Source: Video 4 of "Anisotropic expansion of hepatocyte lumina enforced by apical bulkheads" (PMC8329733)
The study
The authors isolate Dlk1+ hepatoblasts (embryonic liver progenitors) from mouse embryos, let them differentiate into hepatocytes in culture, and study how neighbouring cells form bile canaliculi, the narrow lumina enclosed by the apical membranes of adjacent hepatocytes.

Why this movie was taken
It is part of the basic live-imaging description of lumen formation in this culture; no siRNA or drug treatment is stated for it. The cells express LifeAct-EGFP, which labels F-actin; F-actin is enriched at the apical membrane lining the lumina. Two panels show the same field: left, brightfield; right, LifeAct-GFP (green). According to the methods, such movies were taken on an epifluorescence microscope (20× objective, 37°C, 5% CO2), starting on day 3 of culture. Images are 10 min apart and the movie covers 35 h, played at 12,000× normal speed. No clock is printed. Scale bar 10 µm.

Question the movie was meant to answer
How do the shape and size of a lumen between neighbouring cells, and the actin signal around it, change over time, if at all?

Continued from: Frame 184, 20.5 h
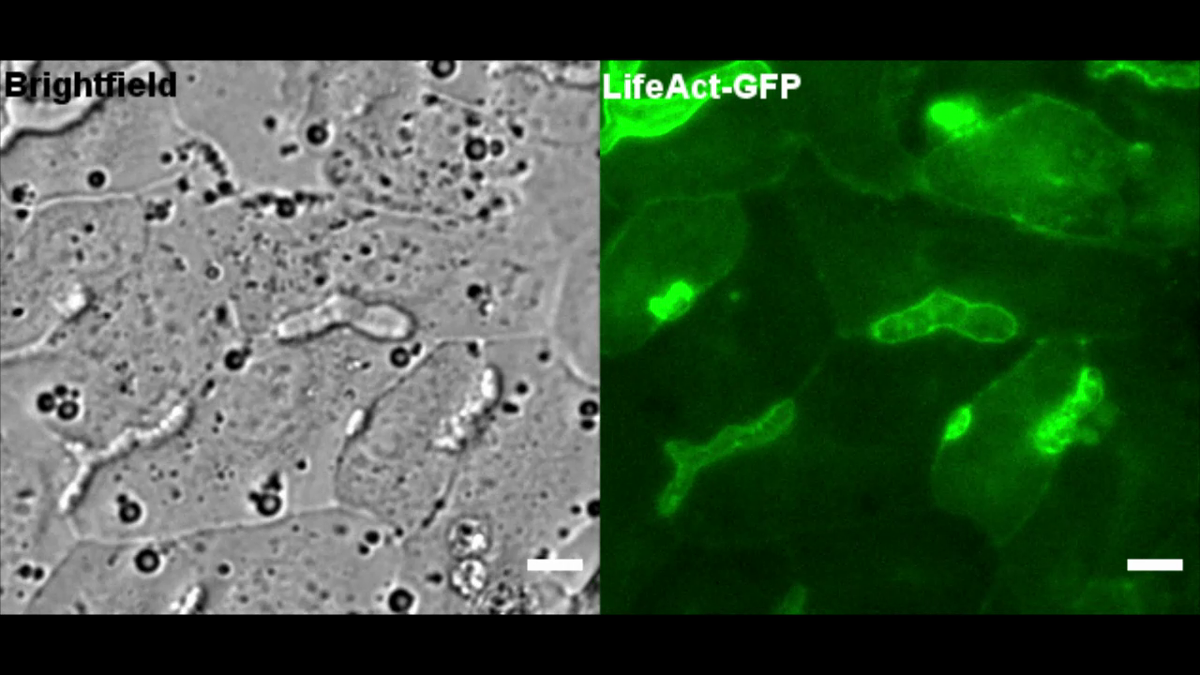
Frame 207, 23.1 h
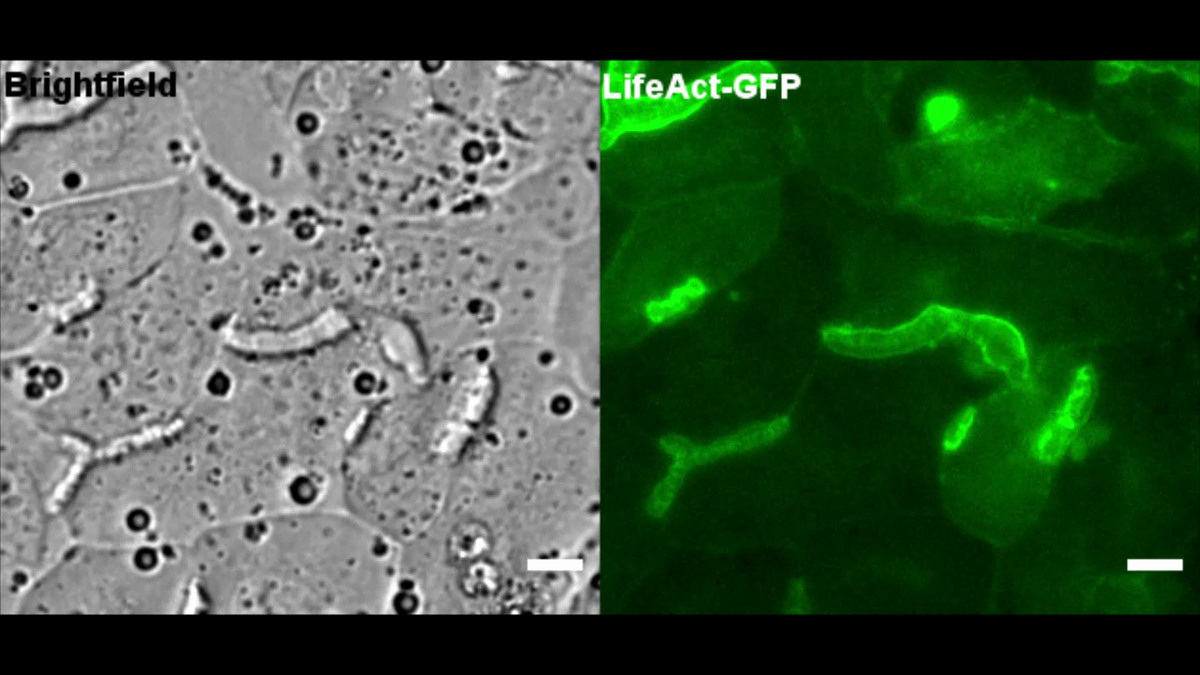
The hepatocytes are extending the central lumen in both directions along their borders, turning it into a curved canaliculus. Its F-actin-lined outline grows from about 27 to over 40 µm. The left end advances toward the third lumen, while the right end bends down and meets the lower-right cell by 22.2 h. The lengthening left arm stays narrow and is divided by transverse lines in brightfield, with F-actin bands across it in LifeAct. These bands are probably bulkheads: known ones are contractile, under tension and link opposite walls (PMC9930133), so they could make the arm lengthen rather than swell. The unsegmented right chamber is wider and rounder, as that idea predicts.

Diffuse LifeAct flares inside the lower-right cell near the contact from 22.2 h, peaks at about 22.5 h and partly fades as its upper margin withdraws by 23.1 h, perhaps a contractile response. Meanwhile the canaliculus's right chamber narrows, its lower wall crumples, and brightfield shows two separate pockets. The open continuity I inferred earlier was therefore either temporary or incomplete.

The lower-right lumen sheds its folds and becomes a compact two-walled slit. The left-hand cell's dense actin mass lengthens into a lobed structure with a beaded refractile pocket, probably a lumen opening. The third lumen keeps its forked shape.

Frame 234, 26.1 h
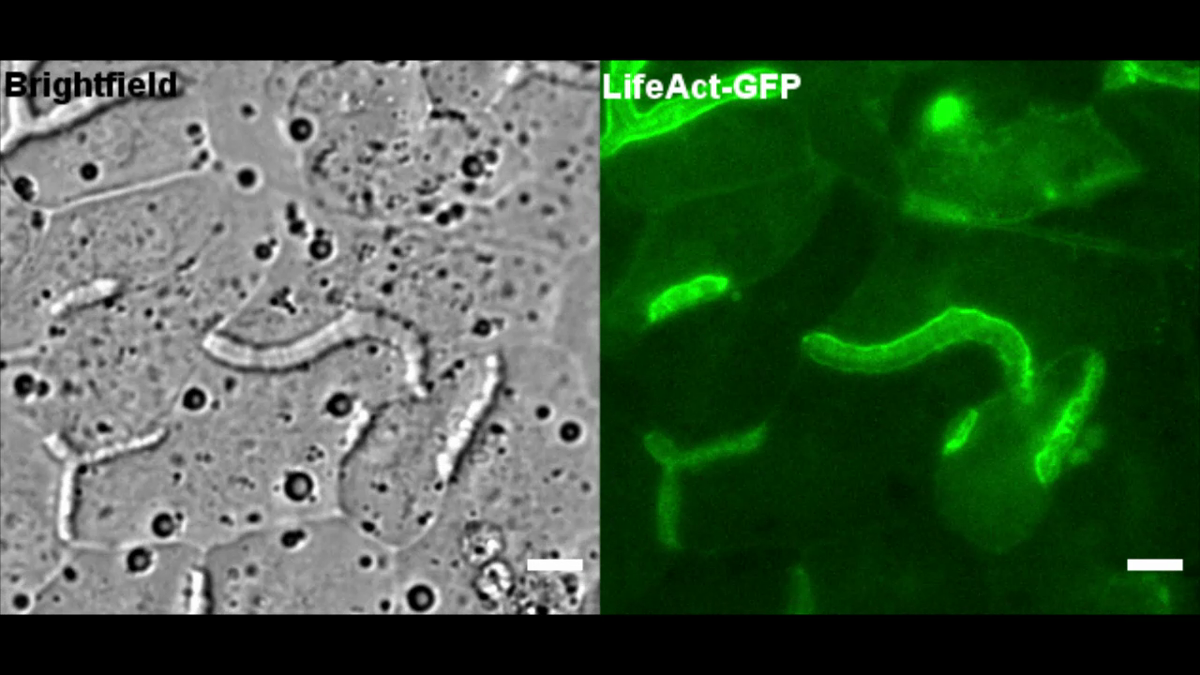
The hepatocytes are consolidating their lumina into narrow canaliculi. The central one becomes an even, S-shaped tube about 5 µm wide, lengthening from about 43 to 50 µm. Its swollen right chamber slims, the actin folds in its lower wall disappear, and the two refractile pockets become one continuous channel by 25.6 h. The separation seen at 23.1 h was therefore temporary. Fine transverse lines still cross its left arm, so links between opposite walls, as well as cortical tension, could keep the width even.

Venting resumes after several hours without a visible droplet: one about 5 µm wide appears inside the right-hand bend at 24.8 h, just as the chambers are rejoining, and dwindles by 25.5 h. No actin burst is caught with it. The tube keeps its shape, so losing this fluid does not collapse it as losses did the earlier boxy lumen.

The left-hand cell's dense actin resolves into two walls with cross-bands around a refractile pocket about 16 µm long, confirming a lumen. The lower-right slit straightens and stretches to about 24 µm. In the forked lumen, the lower arm lengthens toward a cell-cell border while the right arm shortens, so fluid and membrane may be shifting between arms. It still does not join the advancing central tube.

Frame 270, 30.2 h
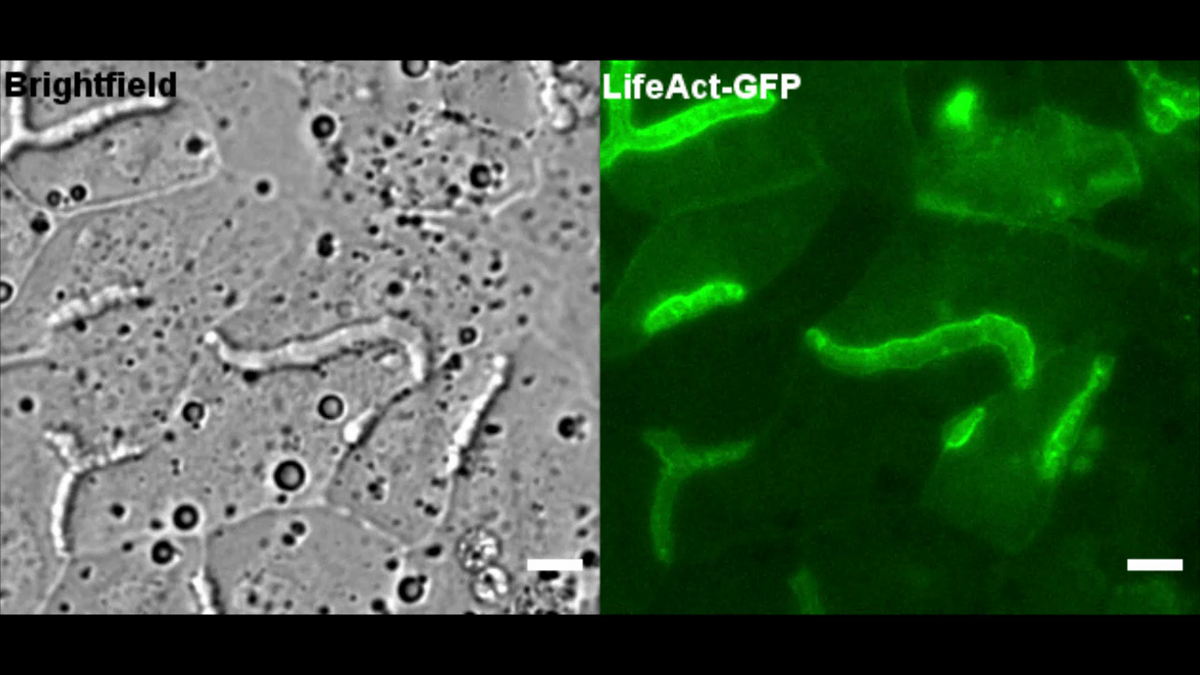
The hepatocytes around the central canaliculus vent it three times without losing its tube shape. Droplets of about 5 µm appear inside the right-hand bend at 27.6, 28.8 and 29.6 h. The first shrinks to a bud by 28.2 h and the second is gone by 29.5 h. At that moment the wall crumples and F-actin concentrates along the inner side of the bend; one frame later the third droplet sits there, dwindling to a small bud as the rim smooths by 30.2 h. Here again the actin burst leads into a droplet rather than following one, consistent with contraction expelling fluid. The first two droplets show no such burst, so bursts are either too brief to catch each time or not always needed. Whether the contents return to the lumen, enter the cell or escape is unseen. The tube stays near 45-50 µm long and slims only slightly, so its earlier elongation has levelled off.

The forked lumen's right arm becomes beaded, probably losing fluid, while its lower arm keeps its channel. The left-hand cell's lumen lengthens slightly but turns scalloped. The lower-right cell's rounded lower margin becomes angular as it fits against its neighbours, and the small lumen on its left border shortens to a compact, refractile pocket.

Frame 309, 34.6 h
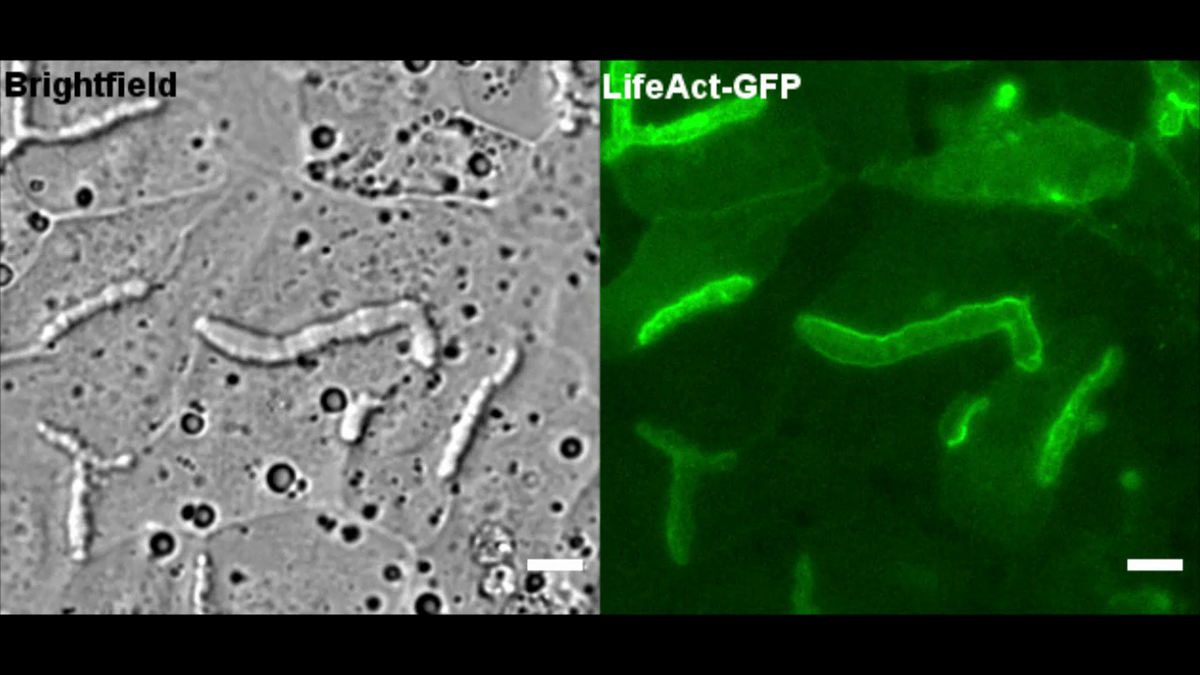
The hepatocytes hold the central canaliculus as a persistent tube, near 50 µm long, through another venting. A droplet of about 5 µm presses against the inside of the bend at 30.6 h and is gone by 31.3 h; the tube is slightly slimmer around then and refills by about 33 h. Its left tip fills from a narrow, actin-dense cap into an open end with a thin F-actin rim, while the opposite bend sharpens. From 32.2 to 33.5 h the upper wall near the bend carries a notch with an actin spot, gone by 33.9 h, probably local contraction or repair. The tube is neither cut nor rounded by it.

The small lumen broadens and branches in brightfield, while LifeAct marks mainly the lower-right cell's side and only a faint rim on the other. The dim neighbour probably expresses little reporter, so uneven expression can hide actin on one side of a shared lumen.

The forked lumen keeps three arms and remains separate from the central tube. From 32.3 h, the LifeAct-bright cell extends a pointed margin about 10 µm toward its left neighbour while its upper actin focus shrinks, consistent with spreading and renewed contact.

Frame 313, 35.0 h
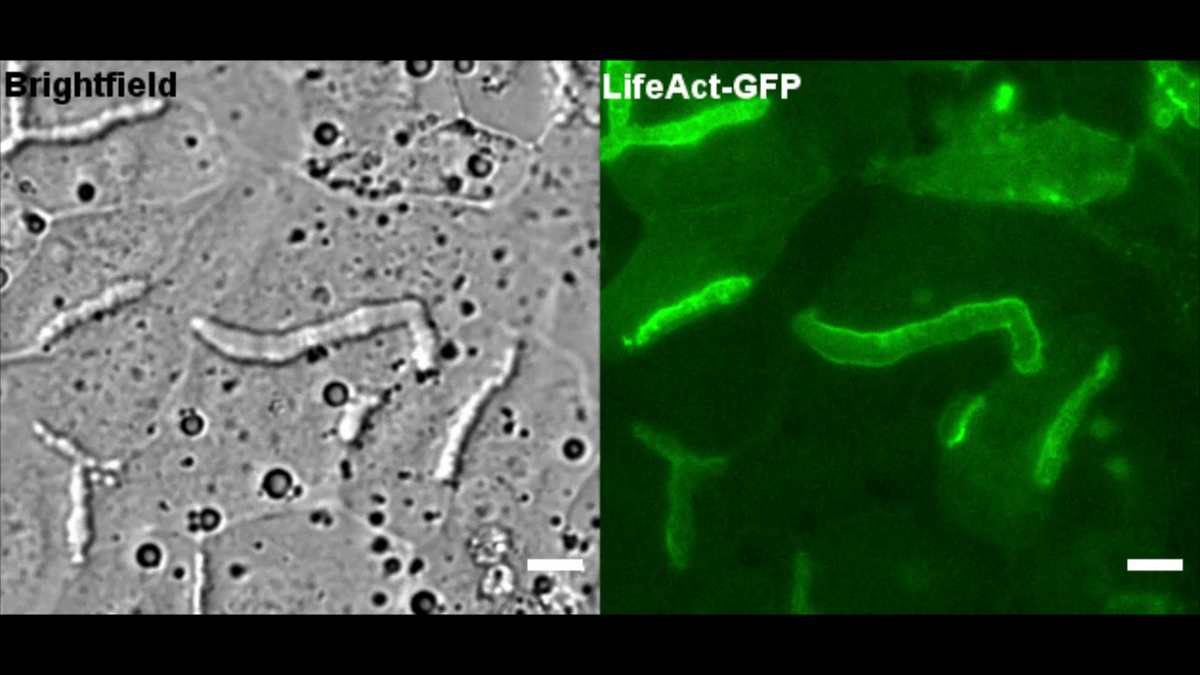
The hepatocytes keep the central canaliculus essentially unchanged as the movie ends: its length, width, bend and continuous F-actin rim all persist, with no new bare droplet. Over this short interval, secretion, leakage and cortical tension are probably close to balance. Dark, probably lipid, droplets move along its outer wall without denting it.

Smaller adjustments continue elsewhere. The forked lumen's right arm breaks into a cluster of refractile beads by 34.9-35.0 h while its faint F-actin outline remains, so that arm is probably losing or subdividing its fluid rather than dismantling its apical domain. In the left-hand cell's lumen, the F-actin extends about 2-3 µm farther along the border at its lower end as a beaded tip, perhaps early apical extension.

Over 35 h, small lumped pockets became narrow canaliculi through repeated filling, collapse and repair, with F-actin often persisting where fluid was lost. The film cannot show whether that actin drives the elongation.

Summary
Neighbouring hepatocytes enclose bile canaliculi between apical membranes backed by F-actin. Lumen shape probably reflects secretion, leakage, membrane supply and cortical and junctional tension. At 0 h three compact, lobed lumina, about 6-12 µm across, had LifeAct-marked rims. The smallest, later central, lumen filled to about 11 µm by 3.3 h, while the lower-right lumen nearly collapsed by 5.3 h, leaving dense F-actin, and refilled by 10.8 h. The third lumen stretched to about 25 µm, thinned by 7.3 h and refilled; it had three arms by 26.1 h. From 12.0 h the central lumen repeatedly shed LifeAct-poor droplets of about 4-6 µm into one side and recovered, most often at 12-18.5 h and 24.8-30.6 h. It elongated from 18 h with F-actin bands crossing its left arm, reaching about 50 µm as a tube about 5 µm wide by 26.1 h, and held that form to 35 h through further droplets. New lumina opened on the lower-right cell's border by 20.5 h and at the left-hand cell's actin mass by 26.1 h.

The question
The movie answers the descriptive question clearly for shape and projected size: lumina fluctuate strongly but end as narrow, elongated canaliculi, some branched (compare 0, 17.2, 26.1 and 35.0 h). Growth is not monotonic, as the lower-right lumen's near-loss at 5.3 h and recovery by 10.8 h show. It answers the actin part only partly. F-actin lines the lumina throughout, condenses during collapse, forms cross-bands in narrowing and elongating lumina, and surges briefly with or just before some droplets (12.7, 15.0, 18.2 and 29.5 h). The central tube's rim ends thinner and more even. Saturation, blurred depth, gradual dimming of the brightest signal and uneven reporter expression prevent measurement of actin amount or true volume. Cause is not tested.

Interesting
1. At least ten droplet episodes come from the central lumen, most fading within about an hour, and all four clear F-actin bursts on its wall are followed by a droplet within about 10 min. Brief contraction may expel fluid through bulging apical membrane; bile-pressure relief by vesicle budding is known in other hepatocytes (PMC10481669). Six episodes show no burst, perhaps because sampling is slow. Confidence is moderate for venting, low for force, route and fate. Faster imaging with a fluorescent bile-acid analogue and a membrane marker, plus myosin inhibition, could test this.

2. Dense F-actin persists when the lower-right lumen empties, and the left-hand cell's dense actin mass later becomes a lumen. Such foci may be retained or nascent apical sites. Confidence is moderate; the LifeAct-bright cell's mass shows that not every focus visibly opens. Apical and tight-junction markers, or local photoablation, could test this.

3. The central tube lengthens four- to fivefold while narrowing to an even width, and the banded left arm stays narrow while the unbanded right chamber swells first. The bands are probably apical bulkheads, which elsewhere carry actomyosin, link opposite walls and let a canaliculus hold more pressure (PMC9930133). Losing them by Rab35 silencing makes lumina expand isotropically (PMC11607689), and this paper's Rab35-silenced movie shows a rounded lumen. Confidence is high for the shape change, moderate for the bands' identity, low for their role here. Junction staining and cutting single bands would test it.

